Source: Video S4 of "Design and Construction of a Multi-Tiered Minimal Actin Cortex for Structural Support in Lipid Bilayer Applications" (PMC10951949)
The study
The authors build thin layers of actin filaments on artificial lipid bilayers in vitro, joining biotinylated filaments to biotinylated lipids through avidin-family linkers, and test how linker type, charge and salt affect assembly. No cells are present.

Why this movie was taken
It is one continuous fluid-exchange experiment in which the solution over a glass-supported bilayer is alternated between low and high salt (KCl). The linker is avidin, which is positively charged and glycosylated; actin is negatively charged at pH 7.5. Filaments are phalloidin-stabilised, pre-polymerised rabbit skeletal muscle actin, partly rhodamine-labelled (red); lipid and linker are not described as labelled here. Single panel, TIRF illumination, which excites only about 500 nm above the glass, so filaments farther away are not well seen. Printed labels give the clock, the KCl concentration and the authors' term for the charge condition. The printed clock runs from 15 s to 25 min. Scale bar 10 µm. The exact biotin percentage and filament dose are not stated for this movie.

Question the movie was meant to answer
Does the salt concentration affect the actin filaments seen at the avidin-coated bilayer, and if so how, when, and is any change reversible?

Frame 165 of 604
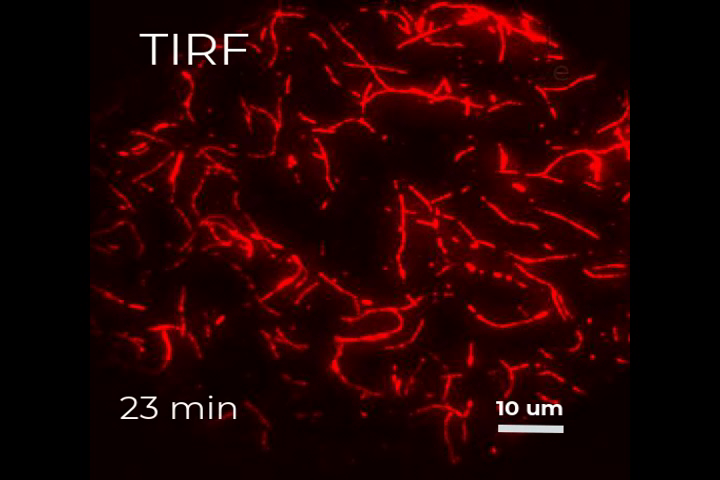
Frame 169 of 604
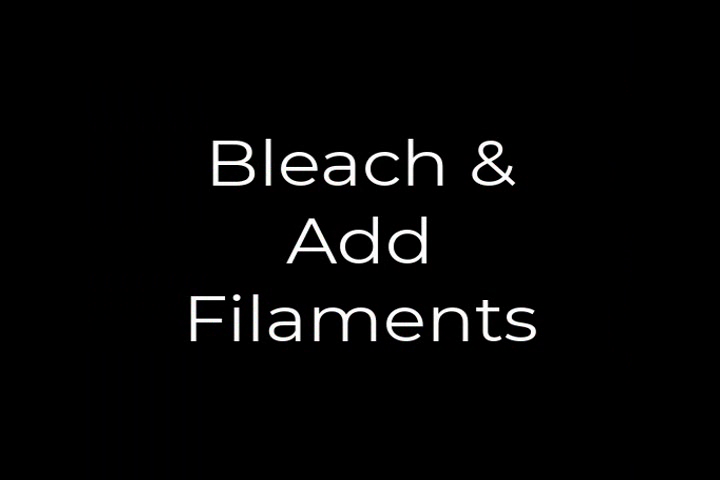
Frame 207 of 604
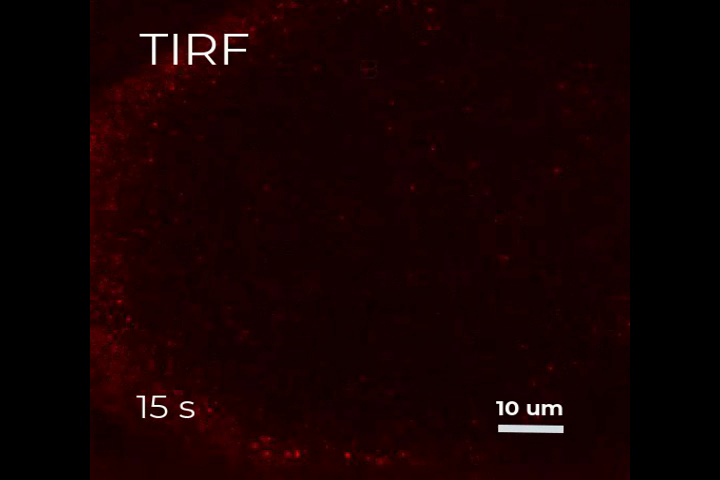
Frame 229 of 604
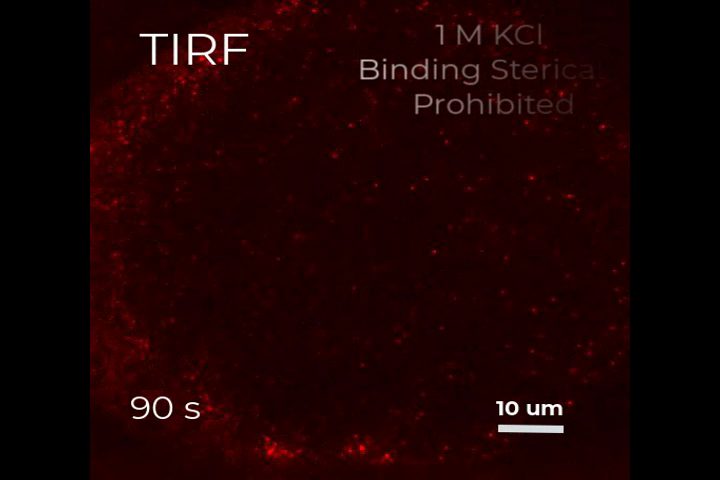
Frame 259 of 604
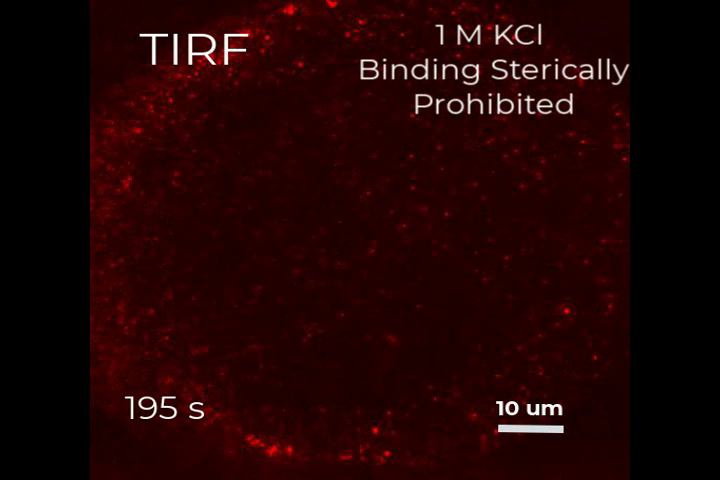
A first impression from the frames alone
The second 0 M network builds in a gap the first left bare, and leaves much of the first network's neighbouring ground sparse. Seen: at 23 min in phase 1 (frame 165) the middle of this region is nearly empty and is bordered on its right by a bright tall strand. In phase 3 a dense tangle with a long arm lands in the middle of that former gap (frames 532-601). The place of the former tall strand stays mostly dark until a filament lands there near 25 min (frame 601). Inference: the first gap was not a permanent avidin-free patch, which weakens the uneven-avidin explanation of clustering. Bleached phase 1 filaments may still occupy their footprint and push newcomers elsewhere, which would be indirect evidence that 1 M KCl did not strip them off. The exclusion is partial, because the left side carries filaments in both phases, and chance landing is possible.

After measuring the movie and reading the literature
No proven pattern between two actin layers
In one movie a bare patch left by a first layer of actin filaments was filled by a later batch, but a field-wide test found no filament-scale avoidance of the first layer, so the pattern does not show whether hidden bleached filaments remained.

Two needed tests come first. Registration of the phases by a fiducial could not be done, and a two-colour view of the first batch does not exist. All that follows rests on one movie with one pair of 0 M phases, and assumes the field did not move.

The first reader saw a bare patch in the first low-salt actin layer receive a tangle in the second, while ground that had held a tall strand stayed dark. They suggested that bleached, still-bound filaments steer newcomers away, so 1 M KCl had not stripped them.

The local event, one gap and one strand, is real. The gap holds only short filaments until a tangle arrives between frames 527 and 529; the strand ground stays sparse until a filament crosses it by 597. But the gap was chosen among the emptiest 1% of boxes in phase 1, and by 601 it ranks only in the top 21% of phase 3. The strand footprint at 589 is as empty as 9% of placements, at 601 as 41%.

At filament scale I found no exclusion: 0 of 6 time points show a deficit of overlap, and 0 of 15 tests show enrichment in the first layer's voids. At zero shift the test would catch a 20% loss in 97% of simulations. 

Some measurements lean the other way. Over blocks of about 8 um the two layers are weakly opposed at 5 of 5 times, which are not independent, and more so than flipped controls. Overlap minima under small free shifts are lower than in flipped controls at 3 of 3 times, though at three different shifts, and a hidden 20% exclusion would go unseen. Uneven illumination, chance, or a weak real effect could each give this; I raise the novel reading to 7%.

Video S5 offers one comparison: after bleaching a dense layer, a second batch lands independently of it (1.03 to 1.12). That its first layer was still bound is the authors' premise, not something I saw. If so, landing positions cannot tell kept from stripped filaments.

The paper reports later aliquots filling open surface, and its avidin series shows early bare patches filling. It uses Video S4 only for salt-dependent binding and does not compare positions. I found no paper that does, yet no effect is established here.

What is left: given a steady field, this one gap was not permanently unable to bind filaments. Whether 1 M KCl releases bound filaments is untested. Two dyes, or a salt step without bleaching, would settle it.

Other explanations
1) Bleached phase 1 filaments stay and exclude newcomers. For: low strand cover to 589, the negative 8 um trend. Against: 0 of 6 overlap deficits, 0 of 15 void enrichments; 0 of 1 in S5. Not excluded if the stage moved: 20% exclusion at a hidden shift is undetectable. About 7%.
2) Coarse complementarity for another reason (illumination differing between phases, left side dim in phase 3; flow or linker use). For: left dimming seen and block trend. Against: marginal, few independent blocks. About 8%.
3) Stage shift of some micrometres hides real structure. Cannot be excluded; overlaps with 1. It would void the first reader's claim and the gap claim alike.
4) Fixed avidin-poor patches. Predicts positive density agreement; block rho is negative and smoothed densities not raised. About 2%.
Retention v stripping by 1 M KCl: not separable by landing positions. No residual phase 1 pattern early in phase 2 (r=0.017), expected after bleaching either way.

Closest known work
Nearest opened: PMC10951949 (source). Same: bleach-and-measure with later aliquots filling open surface (Figs 8, 9). Differs: no position statistics and no salt step between aliquots. PMC7616522 (search passages only): minimal cortices bound by actin-binding proteins; no successive bleached batches in the passages read. PMC3957580 (abstract only): biotin-streptavidin pinned actin, about lipid domains. PMC9316181 (abstract only): linkers on biotinylated bilayers, no actin. Left as new: only a null overlap test in one movie, plus one in S5.

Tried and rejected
Residual phase 1 pattern in phase 2 or early phase 3: none at zero shift. Log-intensity correlation of 165 with 601, r=0.084, rank 0.997, hinted at positive overlap; with masks and local expectation it fell to 1.08, p_high 0.095, and fixed camera, vignette or MPEG patterns could add to it. A phase 2-phase 3 peak at (7,11) px (z 6.0) was not borne out by spots. Rings for 165 to 601: 0.98-1.05. Search for exclusion at an unknown shift: minima below flips but at inconsistent shifts. Shorter connected objects in phase 3 (median 2.33 v 3.67 um) could mean part-occupied sites, or dim illumination and mask breaks; not used. First mask script printed nothing, redone.

